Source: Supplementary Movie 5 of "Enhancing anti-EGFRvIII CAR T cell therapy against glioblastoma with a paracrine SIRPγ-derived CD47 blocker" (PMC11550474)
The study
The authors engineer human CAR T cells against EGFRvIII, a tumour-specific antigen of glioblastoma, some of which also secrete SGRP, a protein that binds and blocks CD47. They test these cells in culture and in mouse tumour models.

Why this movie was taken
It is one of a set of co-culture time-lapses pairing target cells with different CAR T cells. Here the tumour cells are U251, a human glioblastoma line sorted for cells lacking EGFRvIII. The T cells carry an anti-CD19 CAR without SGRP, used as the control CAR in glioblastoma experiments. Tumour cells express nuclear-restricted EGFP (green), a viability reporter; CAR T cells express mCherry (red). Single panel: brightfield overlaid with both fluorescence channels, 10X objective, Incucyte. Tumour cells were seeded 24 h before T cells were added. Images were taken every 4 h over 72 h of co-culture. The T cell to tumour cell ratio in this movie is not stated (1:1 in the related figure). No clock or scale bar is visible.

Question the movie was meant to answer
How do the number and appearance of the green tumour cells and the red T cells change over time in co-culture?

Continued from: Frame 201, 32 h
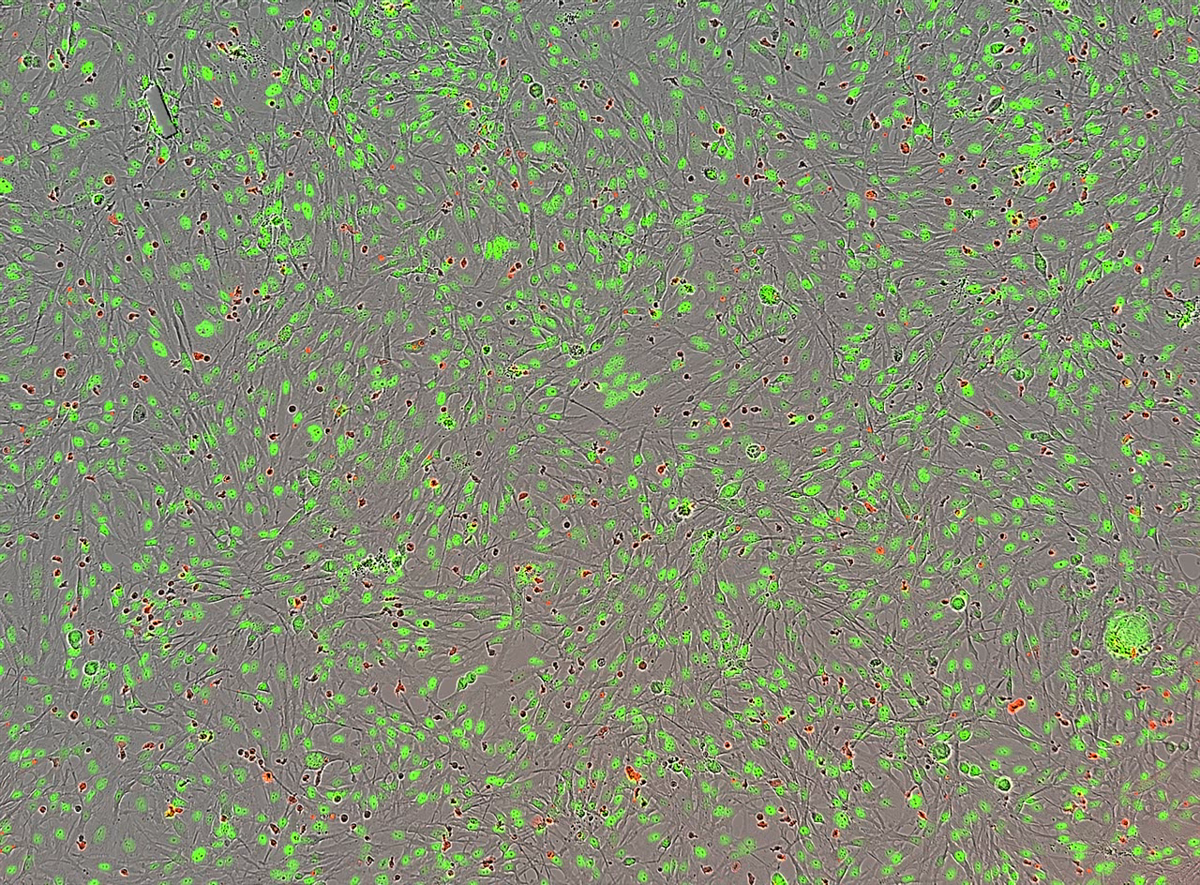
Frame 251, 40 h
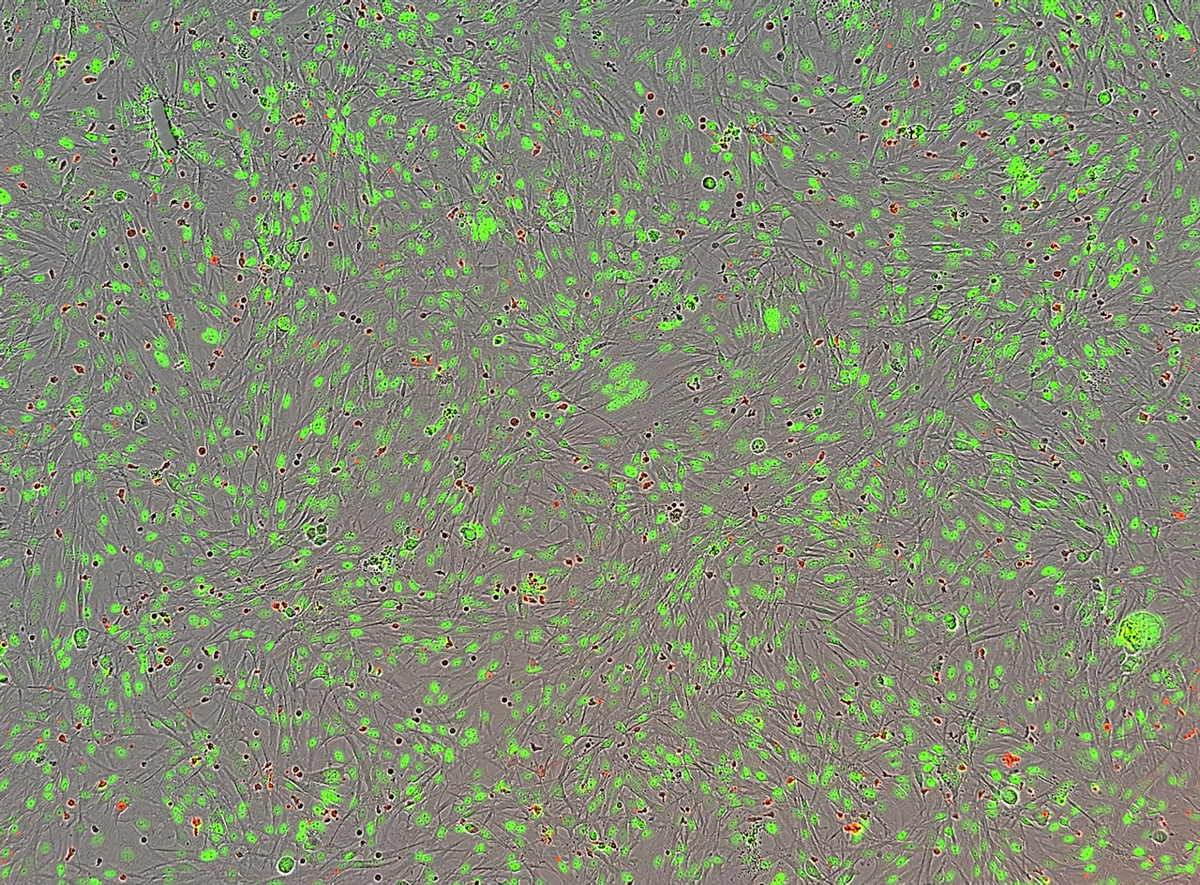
The glioblastoma sheet has reached near-confluence and its net growth has stopped: EGFP-positive nuclei roughly doubled from 0 h to about 36 h but do not increase by 40 h, although a few rounded cells still fit mitosis. Processes run in tight streams. Contact with neighbours and shrinking space probably slow division, while local deaths offset the rest. The giants' fates are clearer. The central one has settled into a smooth, EGFP-bright body without a refractile rim, and has held that form for about 4 h, which strengthens mitotic slippage over death. The right-hand giant has drawn in from a broad disc to a smaller, brighter, rimmed mass with a lump beside it; it may be rounding again, partly detaching or starting to die. The flat giant keeps its grouped nuclei.

T cells are not expanding and are becoming sparser: countable small dark T-cell bodies are about 40% fewer than at 0 h, and mCherry-positive area has fallen about a quarter from its 12 h peak. Some may be hidden in the sheet, but loss is likely. Their loose group toward the left has thinned out, favouring migration over proliferation. In the upper right, an EGFP-positive cluster touched by T cells at 36 h is granular at 40 h, probably a local death. Without CAR antigen, such deaths could be spontaneous or low-level background killing.

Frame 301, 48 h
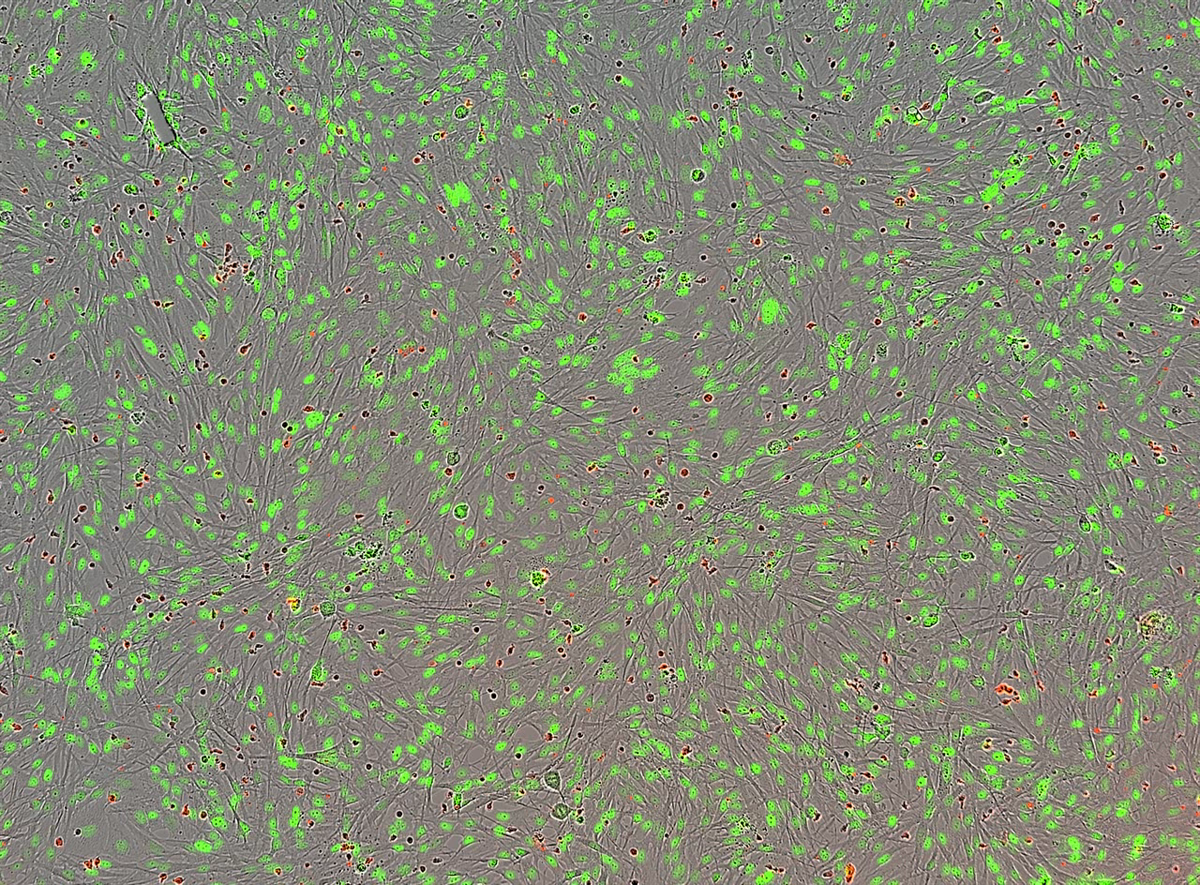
The right-hand giant glioblastoma cell now appears to be dying, while the sheet around it stays crowded and EGFP-positive. Its bright, rimmed mass was already dim and granular by 44 h, and by 48 h it had shrunk into a mottled remnant. Mitotic slippage followed by death fits this history: many abnormal nuclei can leave a cell unable to survive. The remnant's mCherry-channel signal could be T cells, taken-up debris or autofluorescence, so it does not prove T-cell killing.

The other giants differ. The central one stays smooth and EGFP-bright, and the left-hand one persists as a bright lobed cluster, both consistent with survival after slippage; the flat giant's nuclei have drawn into an irregular cluster. A smaller cell below it appears to have been rounded and granular in every frame since about 24 h, so slow death is more likely than one stalled mitosis.

About eight T cells have drawn into a group in the upper left, beside a granular tumour cell. They could be engaging it or gathering at a cell already dying. T cells elsewhere remain scattered without obvious expansion. A granular EGFP-positive cluster near T cells right of the central giant may be another local death, but losses remain patchy.

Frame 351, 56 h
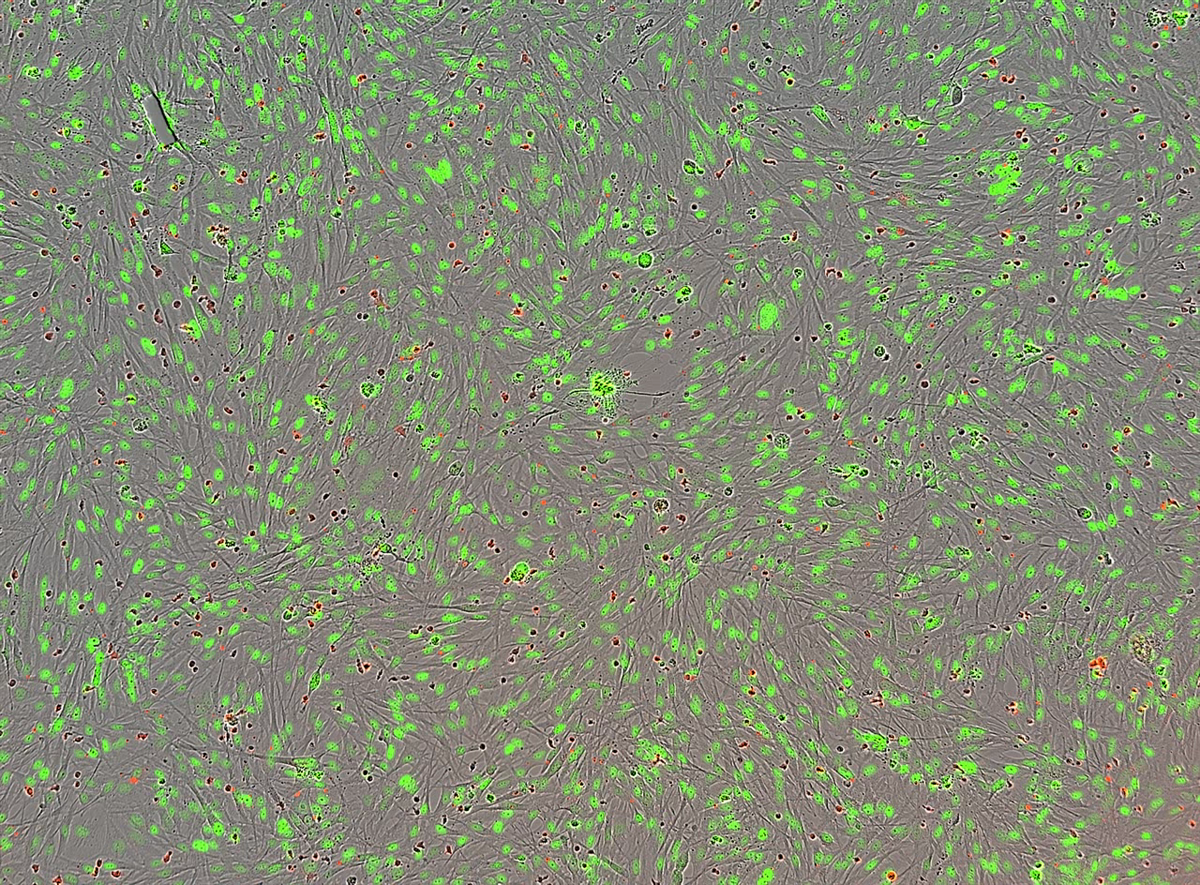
The flat giant glioblastoma cell has collapsed and is probably dying, while the surrounding sheet stays crowded and EGFP-positive. Its nuclei were still clustered in a spread body at 52 h. By 56 h it has contracted into a granular, blebbed mass with its EGFP clumped together, leaving a cell-free gap on one side crossed by a thin retraction strand. The blebs fit actomyosin contraction during apoptosis better than smooth mitotic rounding. Few T cells lie against it and none form a cluster there, so the burden of many abnormal nuclei is a plausible cause, though a T-cell hit within the 4 h gap cannot be excluded.

The central giant remains smooth and EGFP-bright, and the right-hand giant persists only as a mottled remnant. A few other granular cells, some newly rounded, are scattered to the left of the collapse.

T cells remain mostly dispersed, without obvious expansion. The upper-left group has lost its outlying cells but has tightened, at 52 and 56 h, into a small clump on granular tumour material with some EGFP. Unlike a passing contact, this one lasts. It could be low-level background killing or T cells held at a dying cell.

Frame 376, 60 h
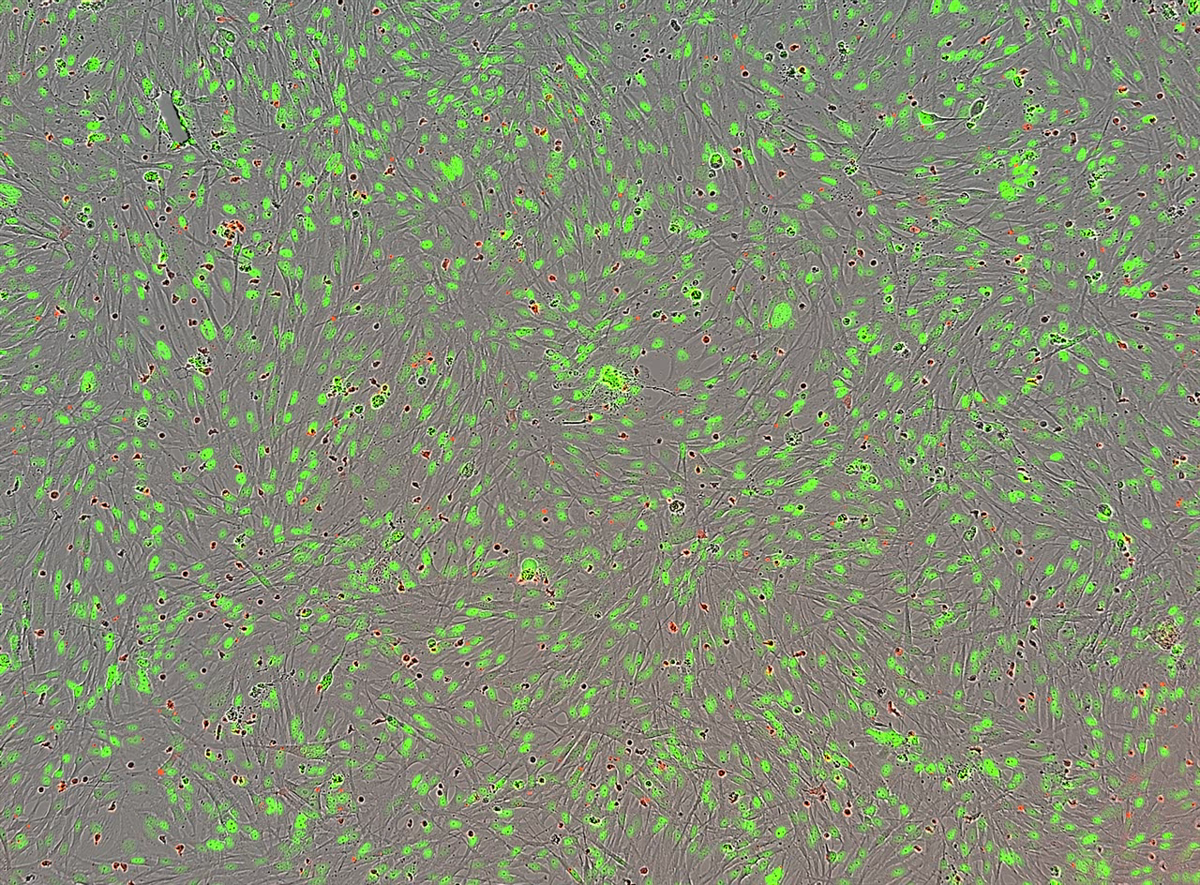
Scattered tumour cells are dying within a U251 sheet that is otherwise crowded and EGFP-positive, and nuclei are now slightly fewer than at the 36 h peak, by just under a tenth. In the upper right, a granular, blebbed cell now sits where processes converge, in a spot that held only flat cells at 56 h. A compact EGFP-bright cluster nearby has separated into several bodies with granular cells among them. Fine debris and granular bodies also look somewhat more common there. Crowding, depleted medium and faulty divisions could explain these losses without CAR antigen, though low-level background T-cell killing remains possible.

The collapsed flat giant still holds clumped EGFP, blebs and its retraction strand, consistent with slow death rather than recovery. The persistently rounded cell below it now looks ragged, which fits slow death; adjacent mCherry signal does not show what caused it. The central giant remains smooth and EGFP-bright.

The small upper-left clump of T cells is still on its granular tumour cell and shows stronger mCherry, so this contact has now lasted at least 8 h. Elsewhere T cells are dispersed and clearly sparser than on the first day, with no expansion.

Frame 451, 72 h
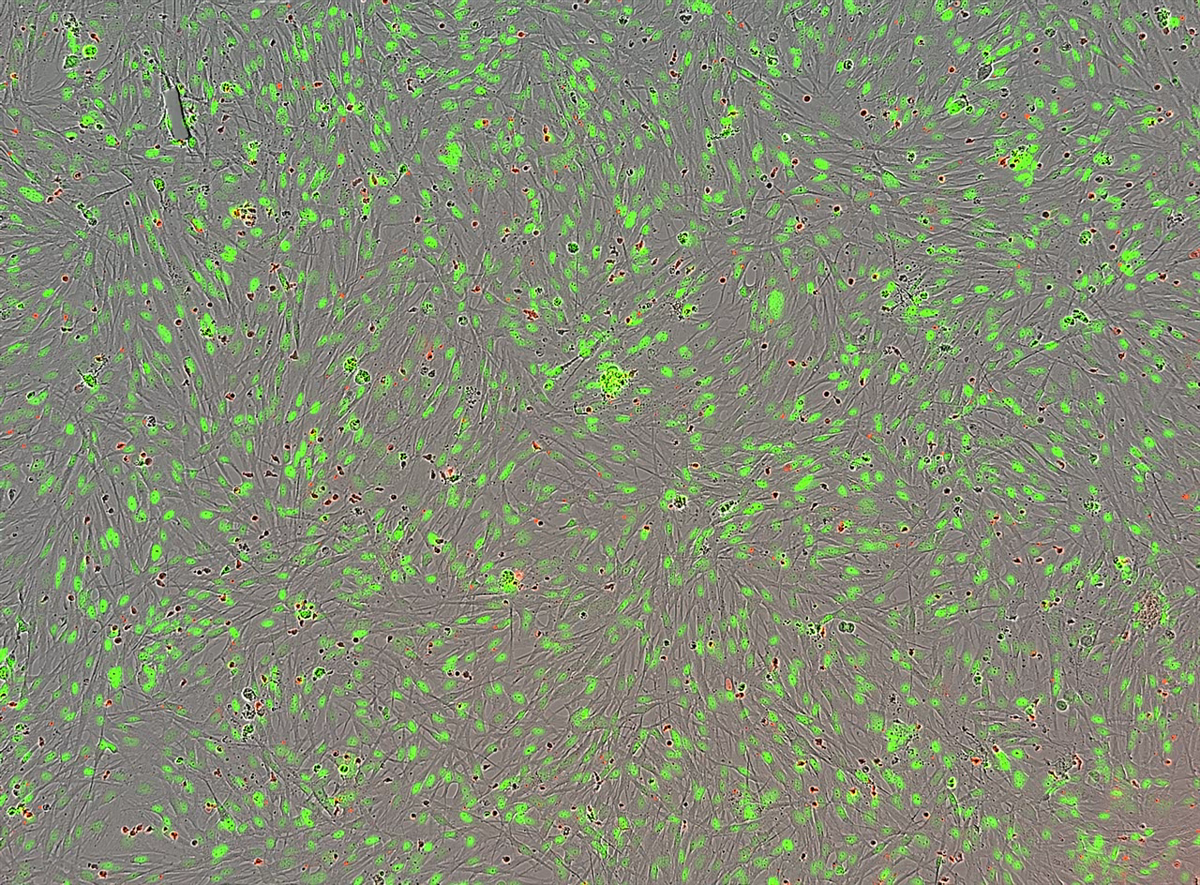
The U251 sheet ends the co-culture crowded and largely EGFP-positive, but no longer growing: nuclei number about 1.7 times the 0 h count yet roughly 12% below the 36 h peak, so scattered deaths now exceed divisions without a collapse. Neighbouring tumour cells have spread into the cell-free space beside the collapsed giant, and its retraction strand is gone. The giant persists as clumped, EGFP-bright granules, still fitting slow death.

To the right of the smooth, surviving central giant, a fragmented patch appeared by 64 h and remains at 72 h, probably a new local death. The blebbed cell where processes converge has left that spot, likely by detaching. The compact EGFP-bright cluster in the upper right drew together, then became partly granular, with mCherry-positive cells at its edge. The small T-cell clump in the upper left still sits on granular, partly EGFP-positive material, about 20 h after it tightened. Both contacts could mean background killing, or T cells meeting dying cells.

T cells elsewhere are scattered and fewer, with mCherry-positive area about half its 12 h peak and no large clusters. Cultured effector T cells need cytokine support and die when it is withdrawn (PMC3943393), so unstimulated cells dwindling is plausible, though some may be hidden or dim. Growth to confluence, patchy loss and T-cell decline are what little CAR stimulation would produce, but crowding, failed divisions and low-level killing cannot be separated here.

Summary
A CAR T cell kills and proliferates strongly when its receptor binds antigen. Here the anti-CD19 CAR should find no target on U251 glioblastoma cells and no SGRP blocks CD47, so tumour growth and background killing dominate. At 0 h, U251 cells form a loose sheet with open gaps and EGFP-positive nuclei. They spread and divide, shown by rounded cells with metaphase-like bars and by closely apposed pairs, and nuclear number roughly doubles by about 36 h. The sheet then stays near-confluent, in aligned streams of elongated cells, while nuclear number drifts down about 12% by 72 h. T cells polarise by 4 h and move between frames, but never build large activation-type clusters, and they become clearly sparser from the second day. Giant tumour cells take several courses: the left-hand and central ones survive apparent mitotic slippage, the right-hand one dies after it (44–48 h), and a flat giant that appeared by 4 h collapses by 56 h. Scattered granular deaths become more noticeable late, without destroying the sheet.

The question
EGFP-positive tumour nuclei go from about 1,000 in the field at 0 h to 1,700 at 24 h, 1,900 at 36 h and 1,700 at 72 h, and keep their EGFP while becoming more elongated. mCherry-positive T-cell area rises about a quarter by 12 h, then falls to about half that peak by 72 h; countable dark T-cell bodies fall from about 600 to 200. T cells change from mostly round to mixed round and elongated forms by 4 h and stay dispersed, apart from small groups. These automated counts are approximate: crowding, flattening and variable mCherry can hide T cells. In the paper's movie of the same control CAR with EGFRvIII-positive U251, tumour cells also grow to a crowded sheet and T-cell signal also falls by about half, but tumour number does not dip. With the anti-EGFRvIII CAR on antigen-positive cells, tumour cells fall to a small fraction and large mixed clusters form. The late dip here is therefore small beside CAR-driven killing, though without a T-cell-free culture its cause stays open. One caution: the posted file for the anti-EGFRvIII CAR on these same antigen-negative cells carries identical footage, and the one for anti-CD19-SGRP CAR on antigen-negative cells repeats that of anti-EGFRvIII-SGRP CAR on antigen-positive cells. The CAR shown here thus rests on the label, and those two files cannot serve as independent controls.

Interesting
Giant multinucleated tumour cells take different paths. The left-hand one leaves rounding by 20 h and the central one after at least 16 h rounded; both then persist as EGFP-bright bodies to 72 h, while the right-hand one dies after apparent slippage. In other cells, death and slippage compete during mitotic arrest, so such variability is expected (PMC3006339). Survivors could be polyploid and treatment-resistant, but irradiated U251 cultures showed only marginal giant-cell enrichment (PMC9865596). Confidence is moderate; histone and tubulin reporters imaged every few minutes, with a caspase dye, would test it.

Tumour cells align into streams as they crowd, and their nuclei become more elongated by 48–72 h. This could reflect contact guidance and might channel T-cell movement. The alignment is clear, but any effect on T cells is a guess. Orientation maps combined with T-cell tracking at different tumour densities would test it.

A small T-cell clump in the upper left stays on granular tumour material from about 52 h to 72 h, and T cells touch a partly granular cluster in the upper right at 72 h. They may be killing through native receptors or gathering at dying cells. Confidence is low; compare tumour-only cultures, untransduced or TCR-deleted T cells, and HLA-deficient targets.

